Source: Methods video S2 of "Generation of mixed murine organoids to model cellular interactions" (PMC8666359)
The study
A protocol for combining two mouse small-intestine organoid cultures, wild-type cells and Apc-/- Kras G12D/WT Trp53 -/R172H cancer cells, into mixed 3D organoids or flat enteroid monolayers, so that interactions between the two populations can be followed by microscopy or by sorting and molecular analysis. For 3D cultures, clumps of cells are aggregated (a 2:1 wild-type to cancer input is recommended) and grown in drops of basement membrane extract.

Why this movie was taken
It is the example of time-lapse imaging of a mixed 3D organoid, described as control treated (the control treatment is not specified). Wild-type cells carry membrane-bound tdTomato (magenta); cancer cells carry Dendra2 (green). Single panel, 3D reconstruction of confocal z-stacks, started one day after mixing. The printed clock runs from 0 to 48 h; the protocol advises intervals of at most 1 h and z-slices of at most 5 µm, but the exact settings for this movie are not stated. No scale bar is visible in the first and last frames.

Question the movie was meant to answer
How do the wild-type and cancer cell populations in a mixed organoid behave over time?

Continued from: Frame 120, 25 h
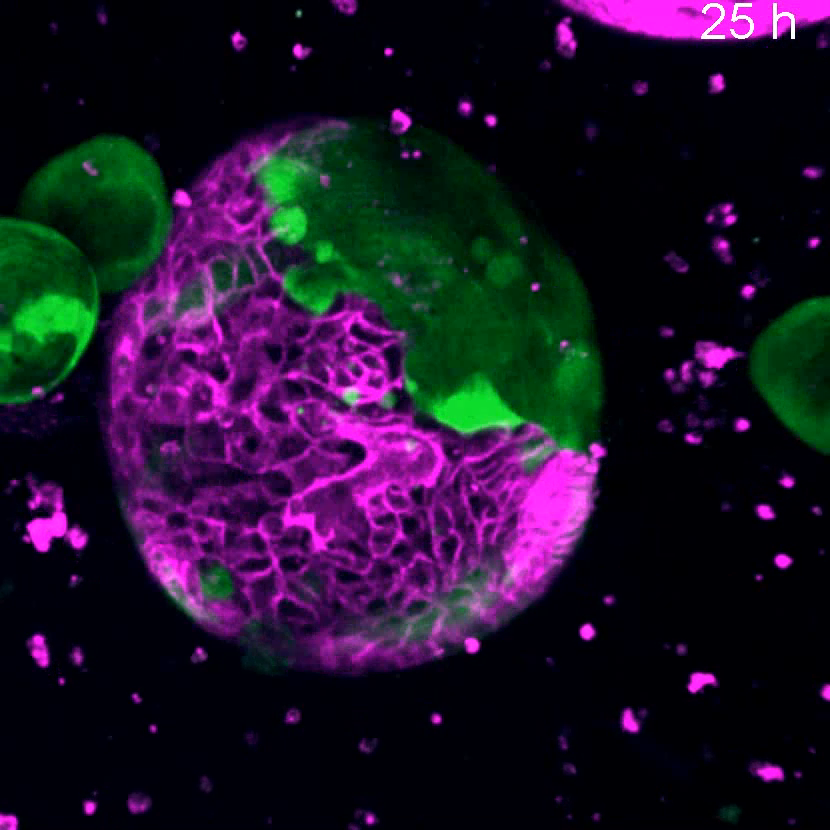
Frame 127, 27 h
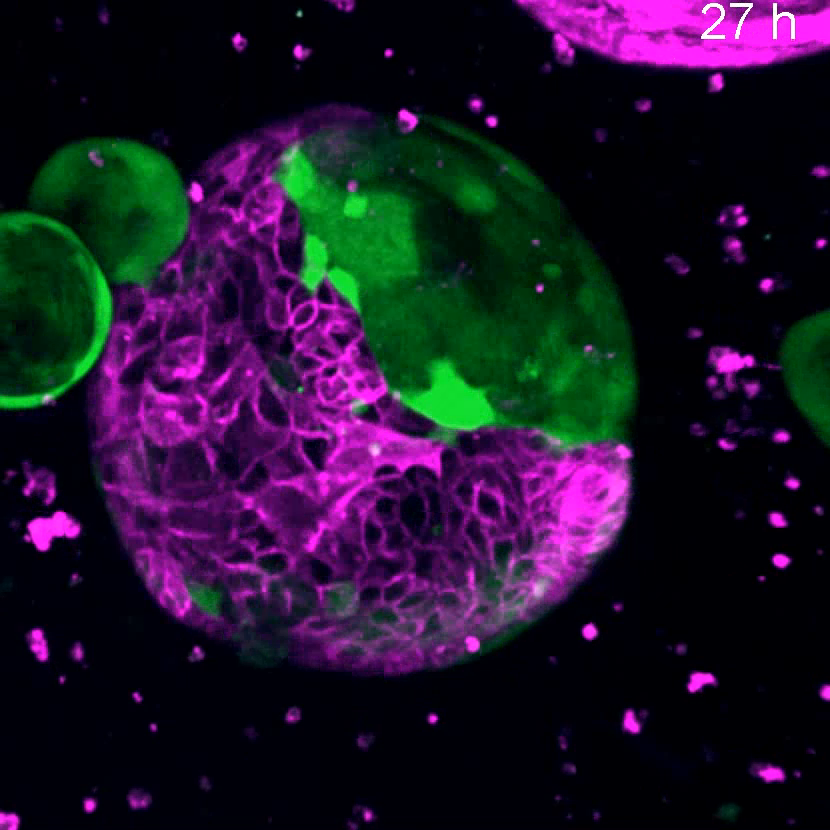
The mixed cyst keeps inflating and becomes rounder, stretching its wall. It widens by about 10% but lengthens by only about 3%, so the elongated shape at 25 h was temporary. Distant debris hardly moves, while debris facing the cancer sector shifts outward, fitting continued secretion. The wall stays dented against the upper-left cancer cyst.

Wild-type cells respond most clearly after 26 h: the dense plaque opens into separate outlines, again suggesting that packing yields to tension. The curled tdTomato band flattens by 26 h into a sheet with concave edges, then tapers, as expected of flattened cells pulled between attachments rather than a free flap.

The Dendra2 lobe withdraws after 26 h, leaving that border straighter, with angular cancer cells lying along it. If these are the earlier rounded bodies, they were probably wall cells rather than extruding ones. The bright wedge gains pointed corners, also suggesting pulling. Neither population is visibly displaced.

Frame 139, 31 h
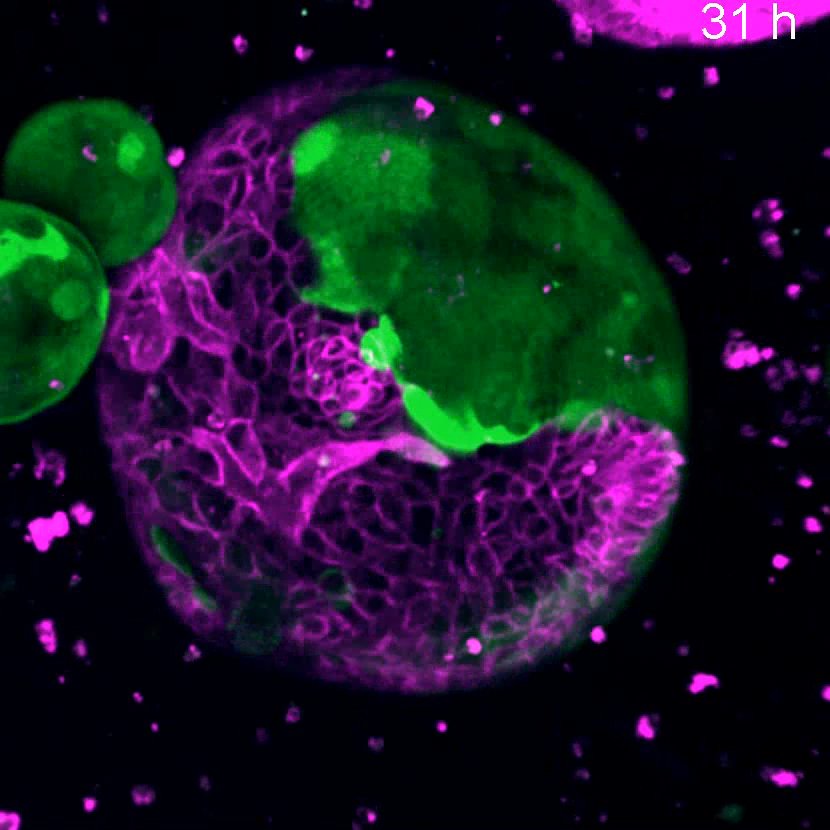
The mixed cyst keeps inflating, widening by about 8% and lengthening by about 10%, enough to move its neighbours. The upper-left cancer cysts shift outward while distant debris barely moves, which fits growing contact pressure from continued fluid secretion.

Most of the wall yields. The Dendra2 wedge loses its inward point by 29 h, then draws out into a thin crescent along the border by 31 h. The angular cancer cells above it merge into a broader, dimmer area, and the dense wild-type plaque opens further, so flattening explains these changes better than invasion.

One group resists: small wild-type cells at the border fan out by 29 h, then form a compact rosette. Local contraction or an early crypt-like fold could do this, so packing does not yield to tension everywhere. A rounded Dendra2 cell beside it, overlapped by tdTomato membrane, persists from 29 h. It may be being squeezed out or engulfed, or simply overlap a wild-type cell. The tapering tdTomato sheet narrows into a band whose tip now overlaps Dendra2 signal, still consistent with stretched cells.

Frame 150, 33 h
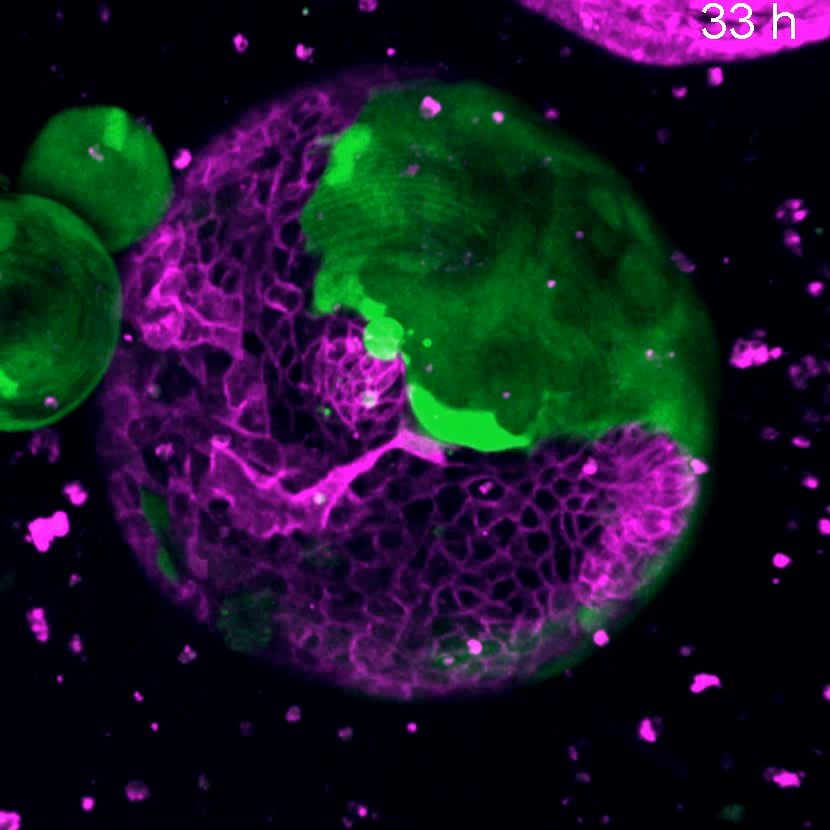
The mixed cyst keeps inflating, but unevenly: it widens by about 5% while its height barely changes, bulging toward the cancer side. Debris there shifts outward, consistent with secretion loading a yielding Dendra2 sector. On the opposite side, the lower cancer cyst enlarges and presses inward, while its upper neighbour shrinks by roughly a tenth. Their outward shift at 31 h was therefore not a lasting push by the mixed cyst.

Wild-type cells facing those neighbours bunch into brighter, folded tdTomato strands, probably from local compression. The plaque repacks and the rosette stays compact, so both may be contracting against the stretch. The tdTomato band narrows and forks at the border, as expected of flattened cells anchored at several points.

The Dendra2 crescent shortens and thickens, so its flattening reversed. The Dendra2 cell beside the rosette rounds into a sphere, with small Dendra2 specks nearby. This favours extrusion, possibly with fragmentation, though mitotic rounding is possible. Neither population is clearly displaced.

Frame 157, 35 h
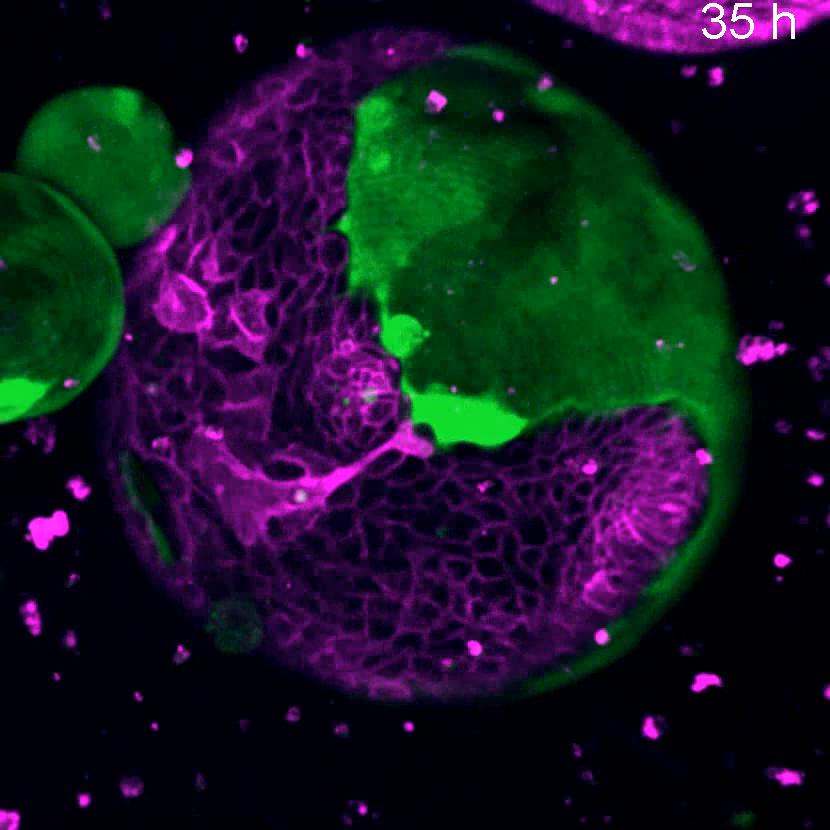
The mixed cyst keeps inflating, now mainly lengthwise: it grows by about 6% in height and 3% in width while distant debris barely moves. The upper cancer neighbour regains roughly the 10% it had lost, so its shrinkage was reversible.

The extruding-looking Dendra2 cell beside the rosette stays rounded and carries small blebs. A tail linking it to the border cancer cells by 34 h thins by 35 h, as the sphere moves off the rosette. Two hours of rounding without division makes mitosis less likely and favours a dying or extruding cell; its separation argues against engulfment by wild-type cells.

Above it, the cancer border retracts and straightens to one small point, probably tethered as the wall stretches, so wild-type cells cover more there without visible displacement.

The rosette keeps tiny central outlines ringed by larger ones, and plaque cells elongate into a fan. Both suggest apical constriction or early crypt-like folding, although tilted columnar cells could look similar. The Dendra2 crescent contracts further into an angular block.

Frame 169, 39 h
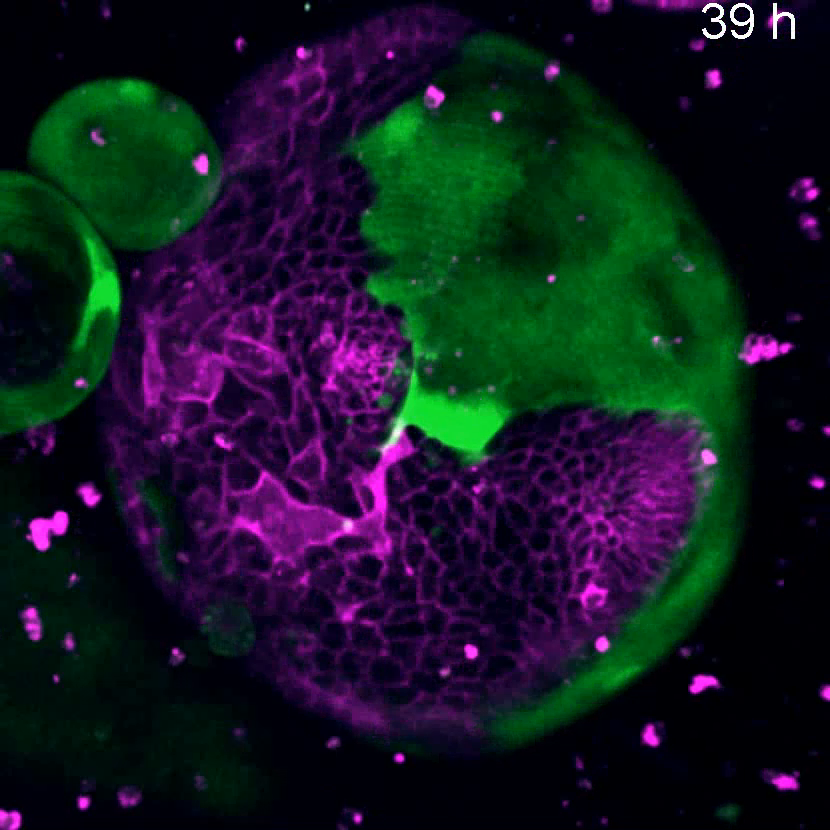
The mixed cyst inflates once more and then stops. Compared with 35 h it is about 11% taller but only about 3% wider, and all of that growth is complete by 38 h; nearby debris hardly moves. The upper cancer neighbour also swells and presses in, probably limiting lateral expansion.

The rounded Dendra2 cell beside the rosette shrinks by 38 h and is no longer recognisable at 39 h, while Dendra2 specks lie along and within the rosette. Fragmentation of a dying cell fits better than mitosis. Wild-type cells could be taking up the debris, so I dismissed engulfment too firmly at 35 h; fragments in the lumen could look the same.

The straight cancer border becomes scalloped as wild-type cells beside it lose their elongation and form a honeycomb of smaller outlines. Local relaxation, neighbour exchange or unseen divisions could explain this. Wild-type cells gain slightly there, but more Dendra2 epithelium shows at the lower rim. Wild-type cells still hold about 60-65% of the visible wall, so neither clearly wins.

The tdTomato band swings into a steeper arm, its tip overlapping the Dendra2 block, as expected of a tensed, anchored cell. In the left cancer cyst, a bright patch appears at the side instead of the base, suggesting rotation.

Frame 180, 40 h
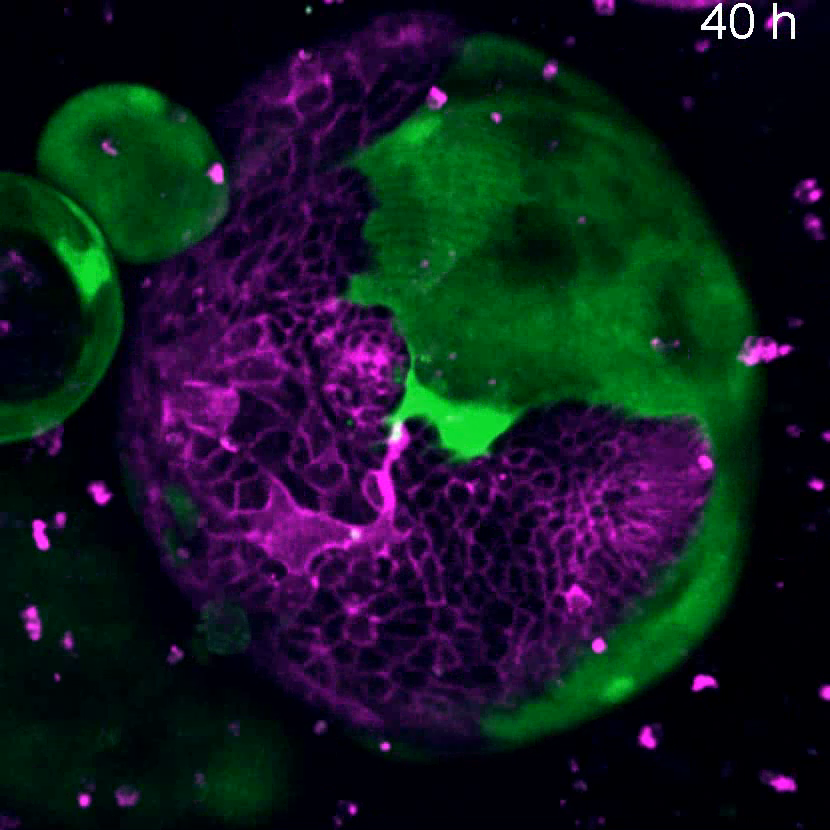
The mixed cyst no longer enlarges, and its wall keeps reshaping. Its width and height fall by about 3%, while the whole cyst shifts by about 4% of its width away from the left cancer cyst, with nearby debris almost still. The upper cancer neighbour follows and deforms into an oval, so contact forces probably persist.

The wild-type rosette rounds into a sharply bounded dome, with a dark groove on its inner side and small, packed cells above. Local contraction could do this, and so could a cluster rounding up before shedding. Early crypt-like budding is less likely than I suggested: in other mixed organoids of these cell types, crypt formation is severely diminished and wild-type cells are increasingly extruded into the lumen (PMC8278394). No cell is seen leaving here. Fewer Dendra2 specks remain near it; their fate is unclear.

Just above the rosette, a cancer lobe pushes into the patch, perhaps filling space as the rosette contracts. The tdTomato arm thins and opens into a loop, while the Dendra2 block becomes concave with drawn-out corners, both consistent with tension. In the left cyst, the bright patch moves farther round, supporting rotation.

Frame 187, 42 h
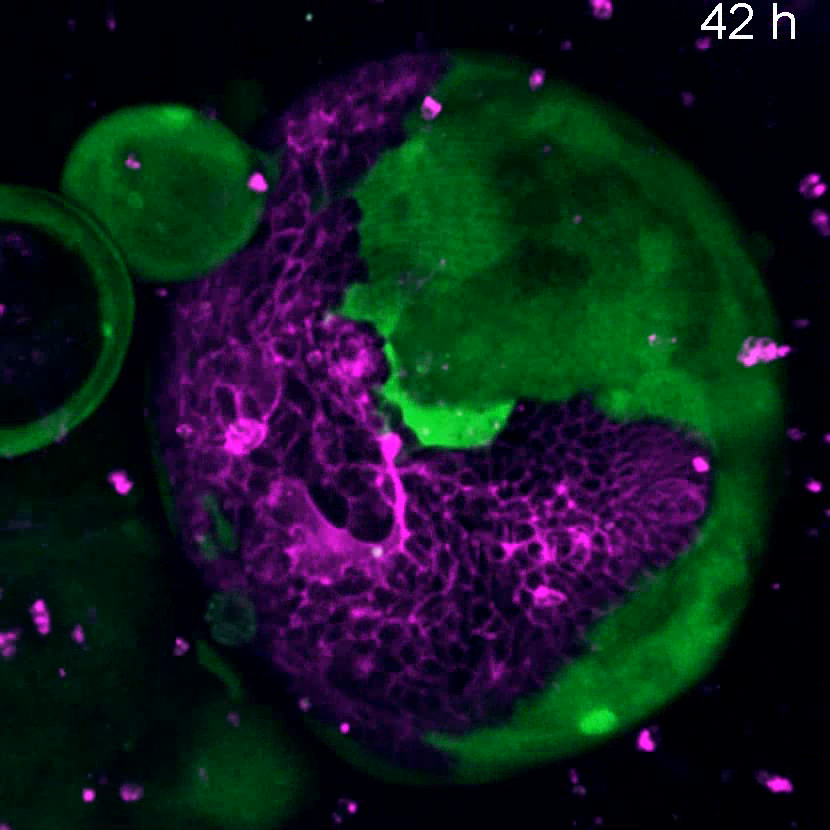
The wild-type patch begins to lose ground while the mixed cyst holds its size. Height and width change by only 1-3%, yet the area showing wild-type cells falls by about 15%, and their share of the visible wall drops from a little over 60% to about half. The whole cyst moves another 4% or so away from the left cysts while debris stays still; both neighbours follow, so they probably still push it.

tdTomato outlines across the lower patch become smaller and thicker, while Dendra2 epithelium widens along the lower rim and a thin Dendra2 edge appears on the flank facing the left cysts. With inflation stopped, wild-type cells could be contracting and pulling cancer cells across; a spreading cancer sheet, cell loss and rotation could each contribute.

After 41 h the rosette shrinks to a ragged, bright core, and Dendra2 epithelium extends along its edge, which favours a transient contraction or cell shedding over crypt budding. Nearby, a flattened tdTomato sheet condenses into a compact body, possibly a cell retracting, extruding or dividing.

The tdTomato arm pulls off the Dendra2 block and straightens across widening dark compartments, as a taut strand would; these could be cell interiors or gaps.

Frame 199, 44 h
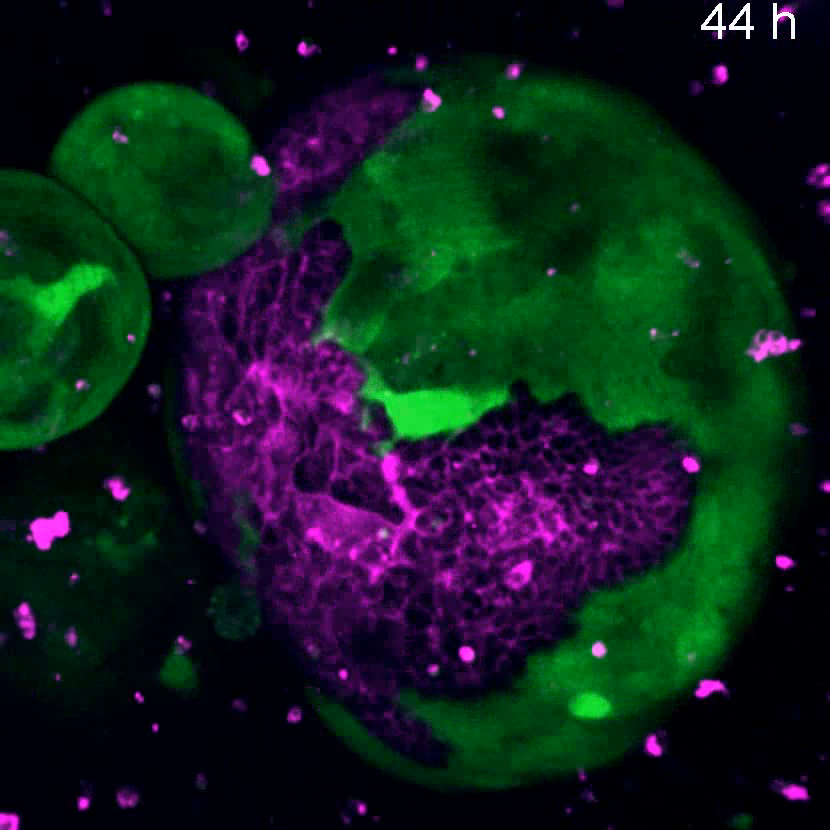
The wild-type patch keeps drawing together and is splitting while the mixed cyst holds its size. Dendra2 cancer epithelium narrows the wild-type neck beside the upper-left neighbour by 43 h, then bridges it by 44 h, leaving a wild-type island at the rim. Cancer cells also advance along the base, where only a thin wild-type tongue remains, and the thin Dendra2 edge on the flank facing the left cysts persists, so cancer epithelium now lies on several sides of the patch. The loss that began by 42 h continues: wild-type cells hold about half the visible wall at 42 h and 42-44% at 44 h. Contraction against a spreading cancer wall fits the smaller, denser tdTomato outlines; rotation or cell loss could add to it.

The compact tdTomato body elongates at 43 h, then merges into the network without visibly dividing or leaving, so it was probably a contracting cell. The dark compartments beside the arm shrink, making a breach less likely. The Dendra2 block flattens along the border.

The left cyst's lumen seems to fill and new tdTomato debris appears, but a change in imaged depth probably explains both.

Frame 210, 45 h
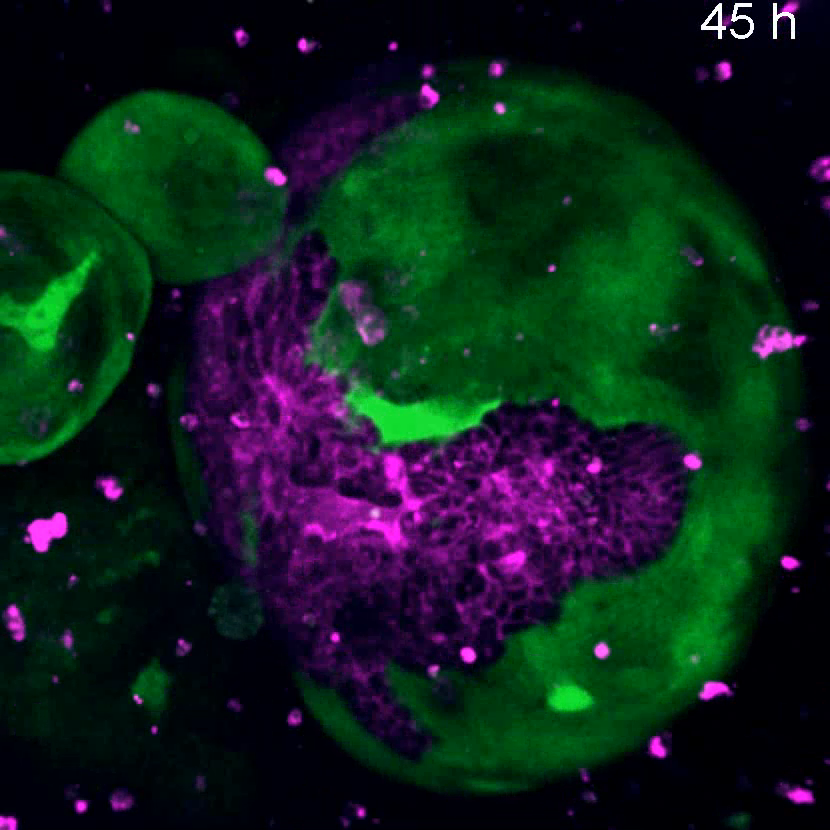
The wild-type patch keeps contracting while the mixed cyst holds its size. Its upper border smooths and draws back slightly, its upper arm narrows, and cancer epithelium advances along the base, yet its far tip stays almost still. Retreat from opposite sides is hard to explain by rotation alone. A bright Dendra2 body in the lower wall shifts with the advancing border, so the cancer sheet is probably spreading or being pulled as wild-type cells draw in.

The wild-type island at the rim dims and thins, through cell loss or by turning out of view. Two rounded tdTomato bodies appear over the cancer wall beside the narrowing arm; they may be shed wild-type cells, though debris drifting there would look similar, so killing by cancer cells is not shown.

The tdTomato strand thickens and its dark compartments shrink, as expected if tension eases. The Dendra2 block regains a concave edge with drawn-out corners, so it is still being pulled locally. The upper cancer neighbour presses farther in.

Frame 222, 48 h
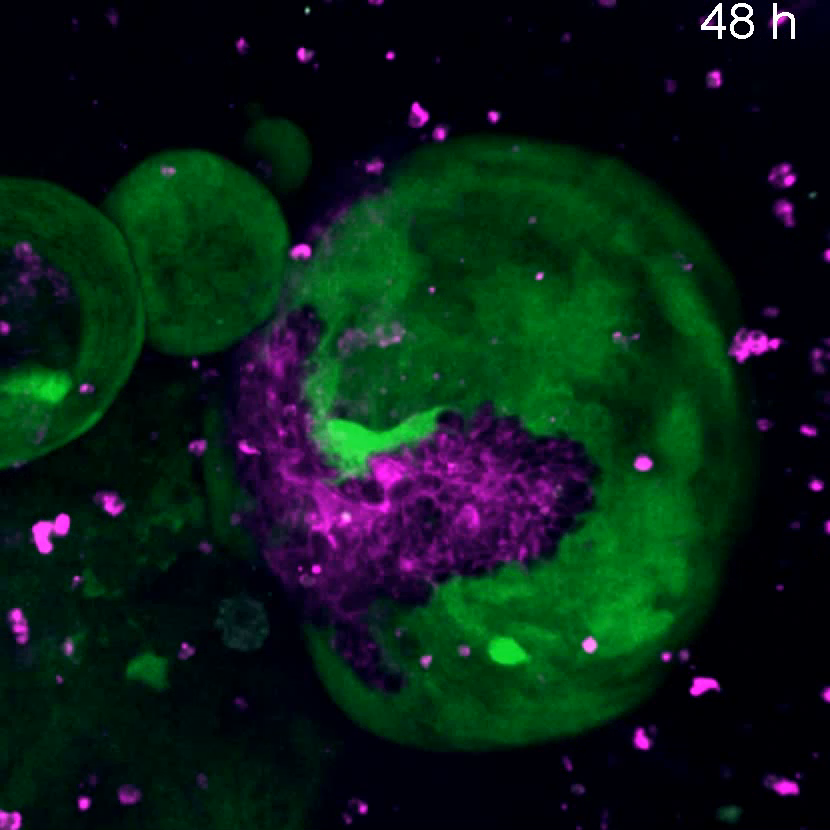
The mixed cyst deflates again, mostly by 46 h. Its diameters fall by about 15%, roughly a 40% volume loss if it is near-spherical. Nearby debris is drawn inward while most distant debris barely moves up to 46 h, so a leak or breach probably vented luminal fluid, as at 12 h, though no tear is visible. The upper cancer neighbour follows the receding wall and rounds up, supporting earlier compression.

As tension falls, the Dendra2 wall becomes brighter and streaked, probably thicker and folded. Wild-type cells bunch into a dense, scalloped patch with bulging edge cells, and their share of the visible wall falls from about 40% to just over a quarter. Even slackening alone would leave that share unchanged. Wall landmarks on both populations also shift together by about 10-15° toward the left cysts, and such a turn could hide roughly half of the loss. The rest is contraction, cell loss or cancer spreading: the basal tongue is nearly cut off, the rim island is almost gone, and a Dendra2 edge lines the flank beyond the patch.

The two tdTomato bodies persist and follow the receding wall, so they are probably held at it, although their lumen or gel side cannot be told. In other mixed organoids, wild-type cells are extruded at this kind of border (PMC8278394). The movie ends with wild-type cells present but holding less wall; active displacement remains unresolved.

